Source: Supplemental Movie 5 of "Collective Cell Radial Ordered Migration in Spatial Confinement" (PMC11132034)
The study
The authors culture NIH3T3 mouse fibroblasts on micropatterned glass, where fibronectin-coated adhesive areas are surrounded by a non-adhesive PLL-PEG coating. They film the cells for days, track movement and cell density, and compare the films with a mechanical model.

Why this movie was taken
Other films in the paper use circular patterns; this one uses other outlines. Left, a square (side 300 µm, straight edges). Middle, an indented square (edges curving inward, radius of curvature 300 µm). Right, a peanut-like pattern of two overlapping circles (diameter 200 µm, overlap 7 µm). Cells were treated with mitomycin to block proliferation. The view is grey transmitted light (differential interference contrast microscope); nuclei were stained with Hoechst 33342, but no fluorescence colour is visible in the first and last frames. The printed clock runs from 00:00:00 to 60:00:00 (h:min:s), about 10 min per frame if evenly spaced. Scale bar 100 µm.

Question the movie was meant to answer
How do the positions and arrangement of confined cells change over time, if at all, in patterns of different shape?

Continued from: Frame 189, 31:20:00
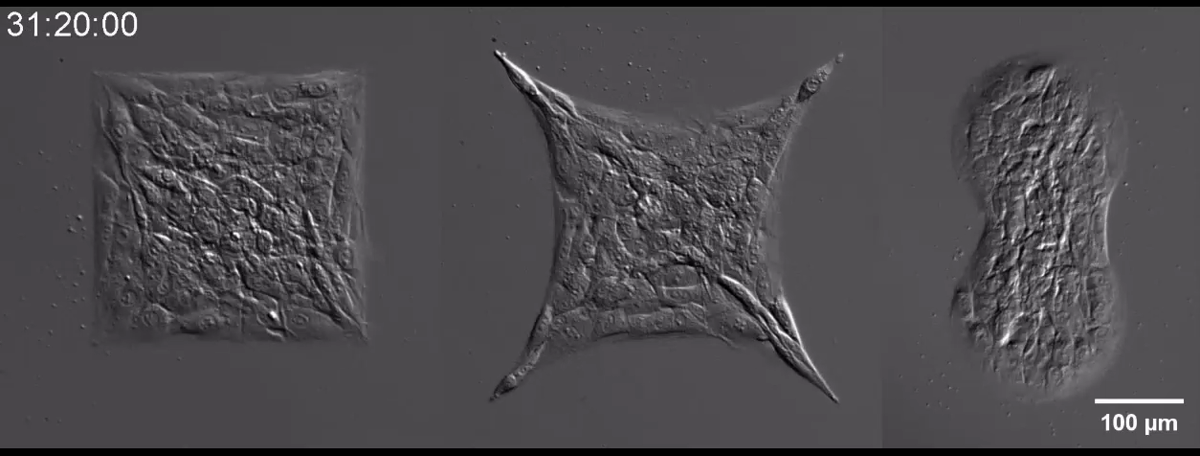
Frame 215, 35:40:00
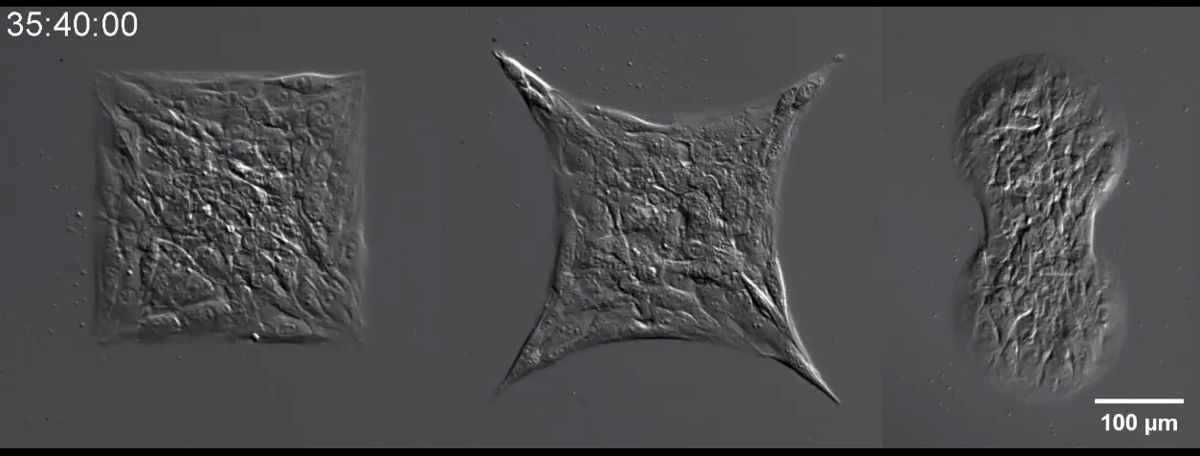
The indented square's fibroblasts are turning their diagonal strand into a compact central mass. The strand is strongest around 32:50, loosens by 33:30, and from then compact, thick cells stay heaped near the centre while flatter cells with visible nuclei surround them. Inward movement has halved to about 1.6 µm/h, so the main inward phase seems to be ending as the centre fills. Here that phase began about fourteen hours later than in the square; arms that hold cells in aligned strands may cause the delay, but these cells also started flatter.

The arms still exchange cells: the lower-left tip cell flattens or withdraws after 32:50, the upper-right cell body backs away from its tip by 34:10, and a spindle cell lengthens along the upper edge by 35:00. The lower-right bundle persists but slims.

In the square, the compact core holds as its flanking elongated cells lose order. Flat cells with clear nuclei widen along the right and top, and others spread at lower left, probably occupying ground left by cells that moved inward.

In the peanut, the right side of the neck curves inward from about 34:10, so both sides are now indented. Bridging cells probably shortened or detached, though the neck remains wider than its designed outline. The axial core becomes less distinct.

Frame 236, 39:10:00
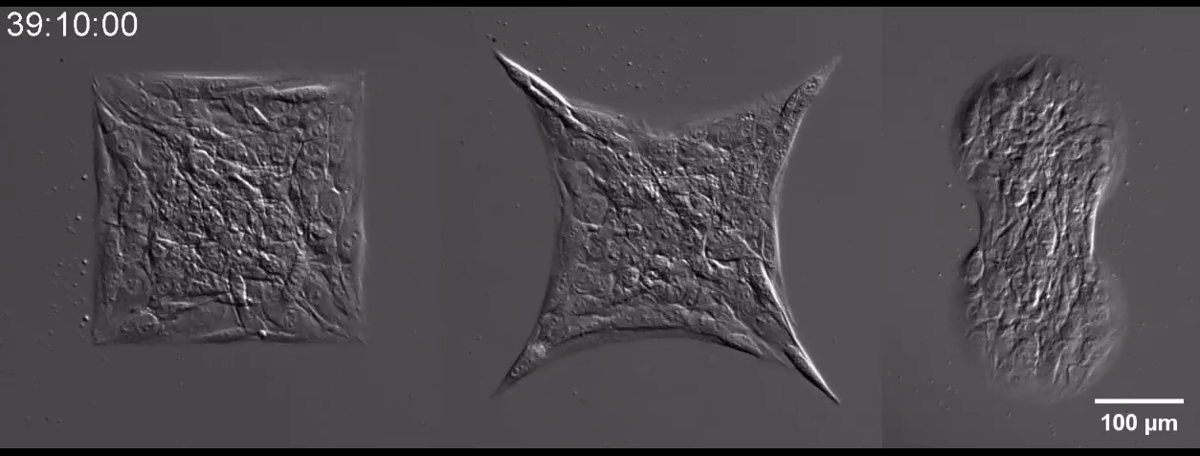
The fibroblasts keep their compact interiors in both squares and rebuild the peanut's axial core, so crowding now outlasts the strands that pass through it. In the indented square, thick, heaped cells stay central while flat cells with clear nuclei widen along the left and upper-right margins, and the upper edge draws in to a notch by about 37:30, probably under tension. From about 38:40 a strand from the upper-left arm crosses this mass toward the lower-right bundle. The arms therefore still align cells without dispersing the cluster, probably through traction along the diagonal.

In the square, the core persists beside broad cells on the right, with spindle cells retained at the left and top. Near the lower border, an elongated cell rounds up at 37:30 to 37:50, splits with strong blebbing at 38:00, and leaves two cells that move apart and flatten by 39:00. This is a clear late division, too late to be explained simply by a cell that was past S phase at treatment, so the mitomycin block is probably incomplete or partly released.

In the peanut, lengthwise order strengthens through the neck by 38:40. By 39:10 a roughly neck-wide core runs between flattened lobe margins, consistent with axial crowding.

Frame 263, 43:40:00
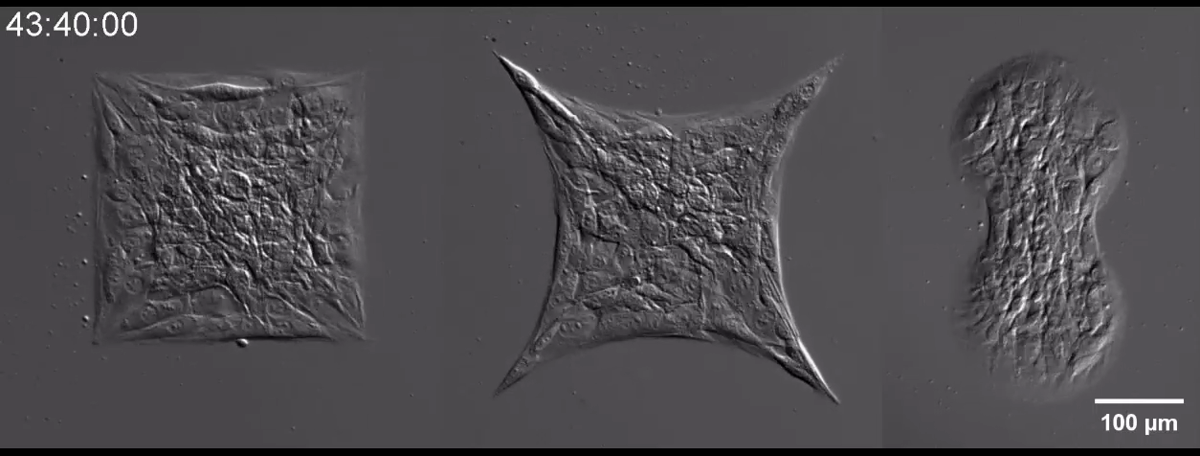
The fibroblasts are sharpening the split between compact interior and spread margin in both squares. In the square, angular, tightly packed cells hold the centre, while flat cells with clear nuclei occupy both sides and elongated cells line the top and bottom. The core now arches away from the lower border and reaches toward the corners, probably because cells there stay under diagonal tension. A small refractile body at the lower border ends up outside it by 42:10, favouring debris from a dead cell.

In the indented square, cells refill the notched upper edge by 40:00. The heaped cells persist around the centre, fed by the upper-left strand, as broad cells flatten below them from about 42:10. Crowding therefore coexists with aligned arms. The refractile body in the lower-left arm is gone by 41:20, and an elongated cell occupies the arm by 43:40.

In the peanut, the right side of the neck curves inward again by 40:00 and stays so, probably through contraction of bridging cells. The axial core persists; a spindle cell lines the lower lobe's right margin only temporarily, from about 41:20 to 43:00.

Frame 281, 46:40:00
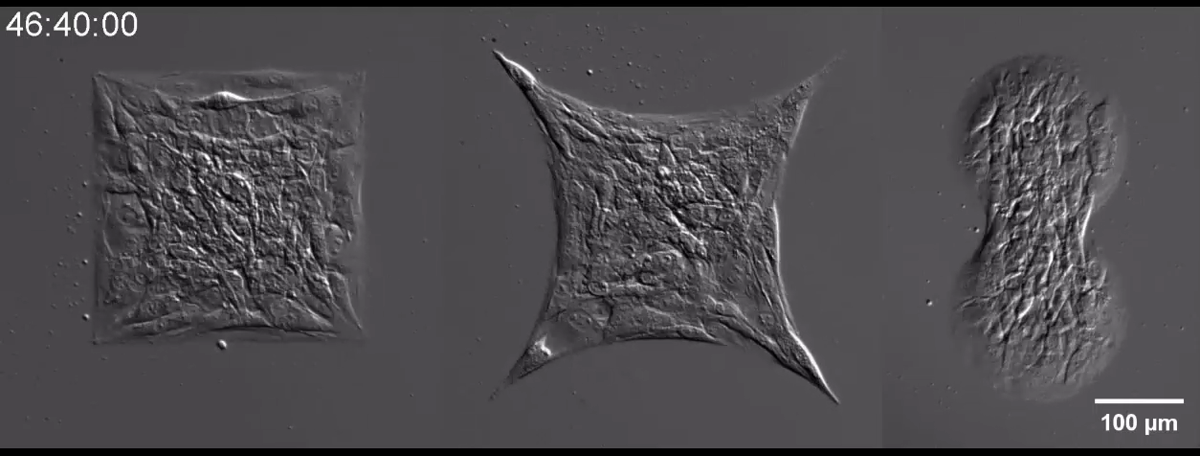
The fibroblasts keep both compact cores while the thin periphery goes on remodelling, so the sorted arrangement now outlasts the turnover of individual cells. In the indented square, broad cells with clear nuclei cover much of the lower part, and heaped cells stay from the centre upward. A ridge toward the lower right strengthens from 45:10 and shortens by 46:40, suggesting brief diagonal tension. A refractile body among the heaped cells persists from 44:10, too long for ordinary mitosis, so it is more likely a dying or extruded cell. The lower-left arm's cell pulls into a refractile clump by 46:40, and the upper-right tip empties, again showing weak hold in narrow tips.

In the square, the core persists between flat side margins. The top spindle cell shortens and thickens from 46:10, probably by contracting or detaching.

In the peanut, the right side of the neck becomes a taut, more indented edge by 46:40, consistent with contractile bridging. The crowded axial core remains between flattened lobe margins.

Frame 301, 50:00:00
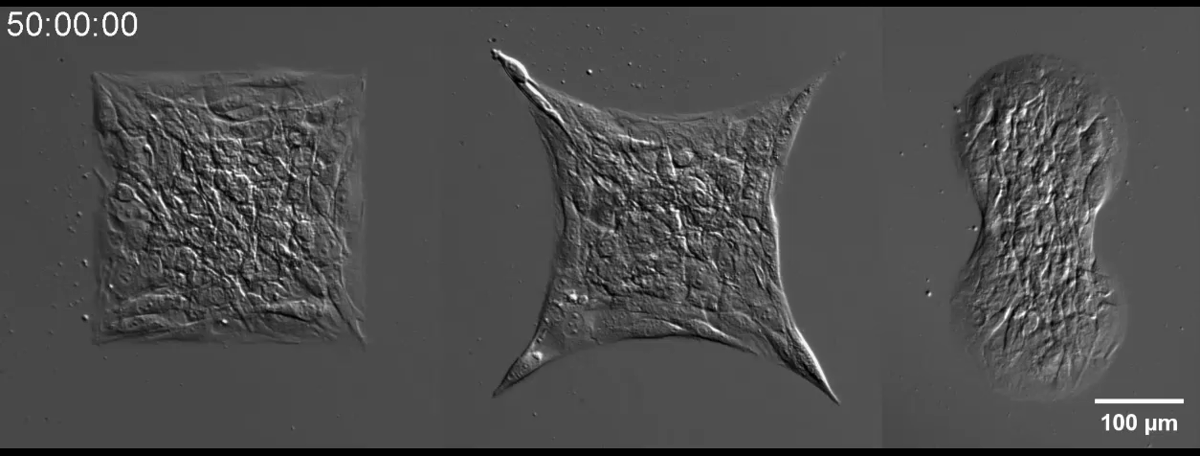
The fibroblasts keep their compact cores while rim cells contract, spread again and refill emptied places. In the square, the shortening top cell becomes most compact and refractile around 47:50, then relaxes into one long, flatter cell by 48:50. It keeps a single outline and never becomes a pair, so contraction and respreading fit better than division or death. Elongated cells stack along the bottom, and the small refractile body outside that border ends up over them by 50:00, probably carried inward on a spreading cell's surface.

In the indented square, the diagonal ridge breaks up from about 48:20, yet the core remains as a mosaic of thick, angular cells, so it does not depend on that strand. A cell spreads back into the lower-left arm, while a granular refractile cluster brightens nearby by 49:30, possibly a blebbing, dying cell. Spindle cells still feed the upper-left arm.

In the peanut, both neck edges stay curved inward, consistent with sustained tension. Lower-lobe cells fan out from the axial core by 50:00.

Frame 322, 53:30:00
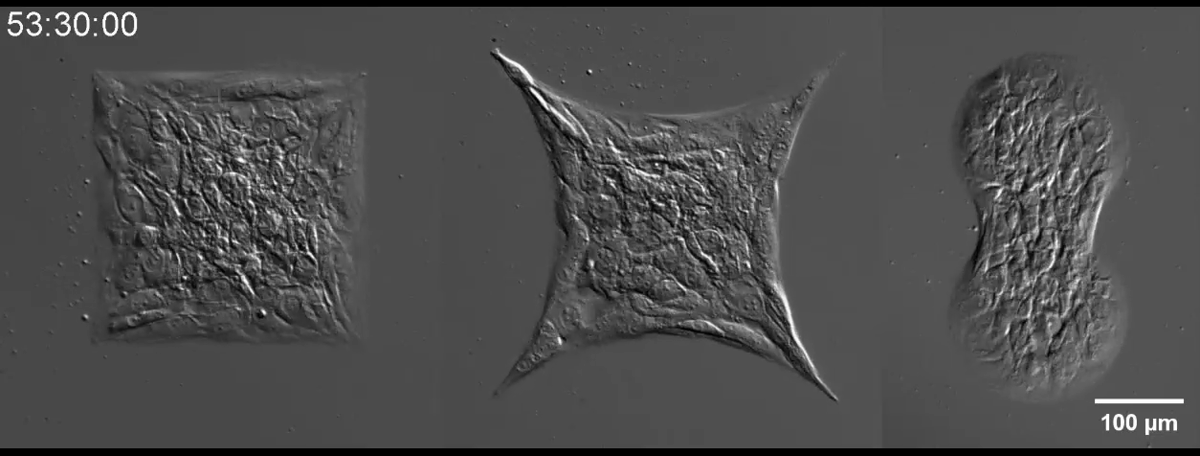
The fibroblasts keep both compact cores as single cells round up and respread around them, so the sorted state tolerates local turnover. In the square, a cell near the right border contracts by 50:40, is round at 51:00 to 51:20, looks two-lobed by 51:40 and has flattened by 52:10; late division or detachment and respreading both fit. Another rounds at the left from 51:20 and is two-lobed at 52:00. One compact body remains there until about 53:00, then flattens by 53:30, which fits a division with one slowly spreading daughter better than death. Flat cells with clear nuclei now flank the angular, tightly packed centre.

In the indented square, the heaped cells stay central as broad cells spread around them, and the upper-left arm still feeds in a thick strand. The refractile cluster at lower left shrinks to a speck, supporting death. The arm cell nearby, rounded until 51:40, has flattened by 53:30, while spindle cells thicken along the lower edge.

In the peanut, the neck's right side becomes a straighter, taut edge from 52:20, probably through renewed bridging. Core cells grow shorter and less aligned, yet stay crowded between flatter lobe margins.

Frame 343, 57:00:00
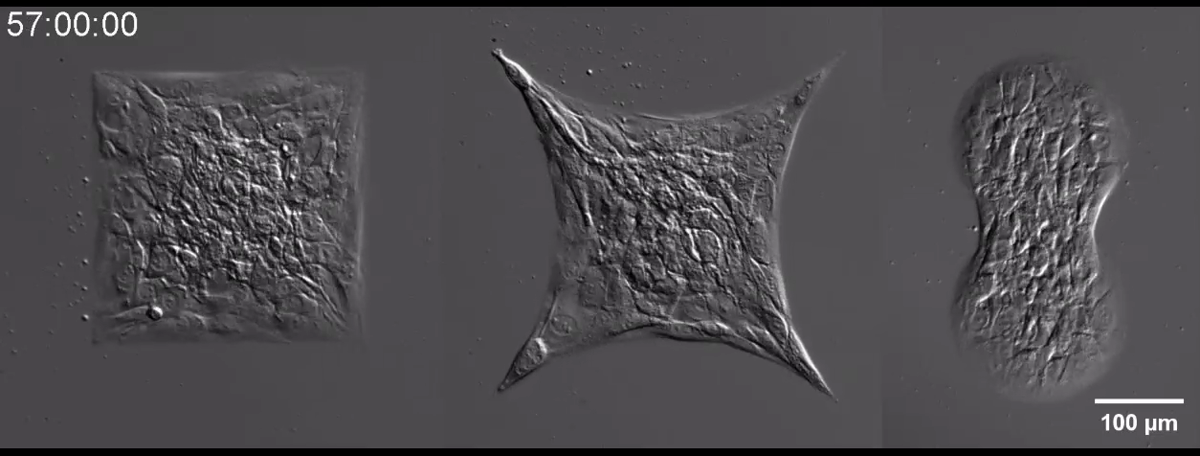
The fibroblasts keep both compact cores, and the indented square's core is now framed by aligned cells instead of being crossed by a single strand. From about 54:40, elongated cells from the upper-left arm extend toward the lower right. By 55:50 they curve around the right side of the heaped cells, while a spindle cell runs inside the left border with a thin, flat margin outside it. The arms probably carry tension around the crowded centre, which looks more tightly packed by 57:00. Broad cells thin out below and to the left. The lower-left arm cell rounds up again by 55:20 and stays refractile, too long for ordinary mitosis, so detachment or death is likelier.

In the square, flat cells with clear nuclei widen at the upper and lower left around the persistent core. At lower left an elongated cell rounds up by 54:30, and from about 55:10 a smaller sphere sits beside an elongated cell. It persists to 57:00, so it may be a dying cell or a daughter that is slow to spread.

In the peanut, the right side of the neck curves inward by 55:20, so the straight bridging edge was temporary. Lengthwise order strengthens around 55:50, then partly loosens.

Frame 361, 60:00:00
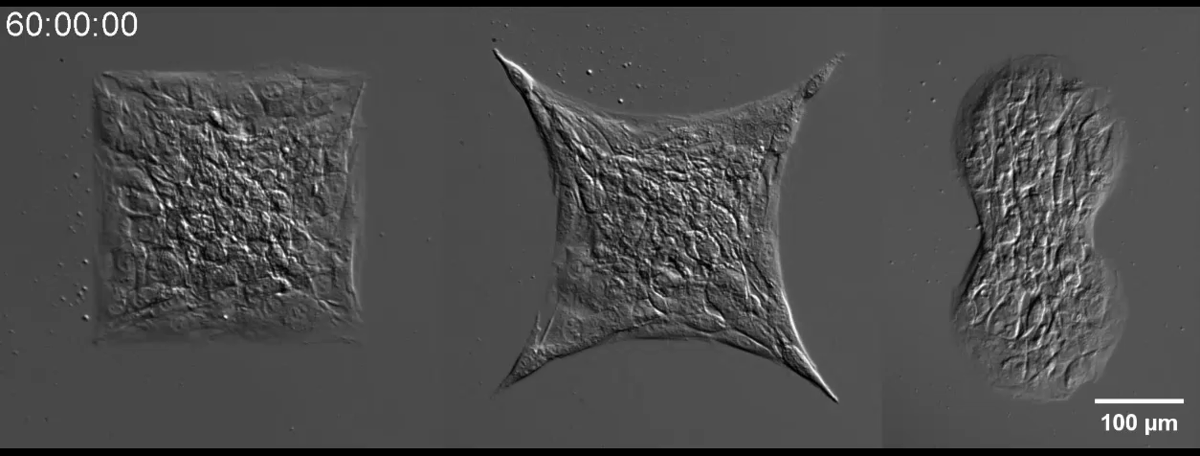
The fibroblasts end with both compact cores intact, while the aligned cells around them continue to turn over. In the indented square, the frame curving around the core's right side loosens from about 58:00, and the lower rim bundle thins by 60:00. The heaped cells stay central, and one ring-outlined cell remains near the same place. Overall speed is now about 7 µm/h, less than half its early peak, suggesting that crowding limits movement. The lower-left arm cell loses its rounded, refractile form by about 59:00, so detachment and respreading now look likelier than the death suggested earlier.

In the square, the sphere at lower left flattens into a granular patch between 57:30 and 58:10; respreading or breakdown both fit. Flat cells with clear nuclei surround the core as the right rim draws inward by 60:00, probably under tension.

In the peanut, lengthwise order returns through the upper lobe and neck by 59:30, while lower-lobe cells are rounder and flatten toward the margin. Across all outlines, cells thus sort into crowded interiors and spread margins; shape seems mainly to influence alignment and perhaps timing. Inward migration explains part of this sorting, but its driving force remains unknown without force measurements.

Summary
NIH3T3 fibroblasts grip fibronectin through integrins and pull with actomyosin, while PLL-PEG fences each island. At 00:00:00 many cells in the square were compact, the indented square's cells followed its edges and corners, and the peanut was packed without clear order. The cells first crawled with little net direction, forming and dissolving rim bundles and slanted bands, probably through contact guidance and traction between neighbours. A slow inward bias then sorted them. In the square it began at about 6 hours and ran at about 2.4 µm/h to 30 hours; the thickest relief moved from near the border toward the centre, and a compact mass held from 27:10. In the indented square it was absent until about 20 hours, reached about 3.3 µm/h from 20 to 30 hours, and gave a lasting core by 35:40. In the peanut, cells drifted toward the long axis at about 1 µm/h from the start, giving a crowded axial core. Speeds fell by a third or more in every island as crowding grew. Cores persisted to 60:00:00 while cells around them contracted, respread, divided or died.

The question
The arrangement does change: cells in all three outlines sort into a compact interior and a flatter margin, with crowding advancing from the margin inward. The sequence 00:00:00, 11:50, 27:10, 43:40 and 60:00:00 shows this best in the square. The indented square ends with a crowded centre and aligned cells in its arms; the peanut's crowding runs along its axis. Density is only indirectly visible, because nuclei are not shown. In the companion 400 µm circle with stained nuclei, nuclear density rose to about twice average at the centre and fell below a tenth at the rim by 48 hours. There, DIC texture moved inward about twice as fast as nuclei, and kept moving after 40 hours when nuclei nearly stopped, so the speeds above are upper limits. With one island per shape, timing differences may reflect starting density or spreading.

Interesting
What drives the inward bias? In the companion films, a circle with stirred medium still formed a core, which argues against a stable soluble gradient. A Ca2+-free circle did not, which points to Ca2+-dependent adhesion, although Ca2+ removal affects more than cadherins. Elsewhere, rat fibroblasts condense in confinement through contractility and cell-cell adhesion, whereas NIH3T3 interact little [PMC8478414]. Confidence in inward movement is high, in its cause low; N-cadherin knockdown and traction microscopy would test it.

Fibroblasts divide despite mitomycin. Round cells became touching pairs within about 40 minutes from 01:30 onward, and one divided clearly at 38:00. Late divisions cannot simply be cells past S phase at treatment, so the block is probably incomplete. Confidence is high; Hoechst or H2B time-lapse with EdU would show how many cells are added.

The peanut's neck spans about 105 µm at the start and about 140 µm near 24 hours, against roughly 52 µm expected from the stated circles, and its sides alternately straighten and indent. Contractile cells probably bridge the non-adhesive notch; in other patterned cells, myosin II shapes such inward arcs [PMC8391736]. A wider printed neck could explain the starting width but not the changes. Labelled fibronectin and actin, then laser-cutting the edge, would separate these.

Core cells look thick and heaped. They could be a taller monolayer or overlapping layers. Confidence in crowding is high, in layering low, since DIC cannot measure height; confocal imaging would decide.

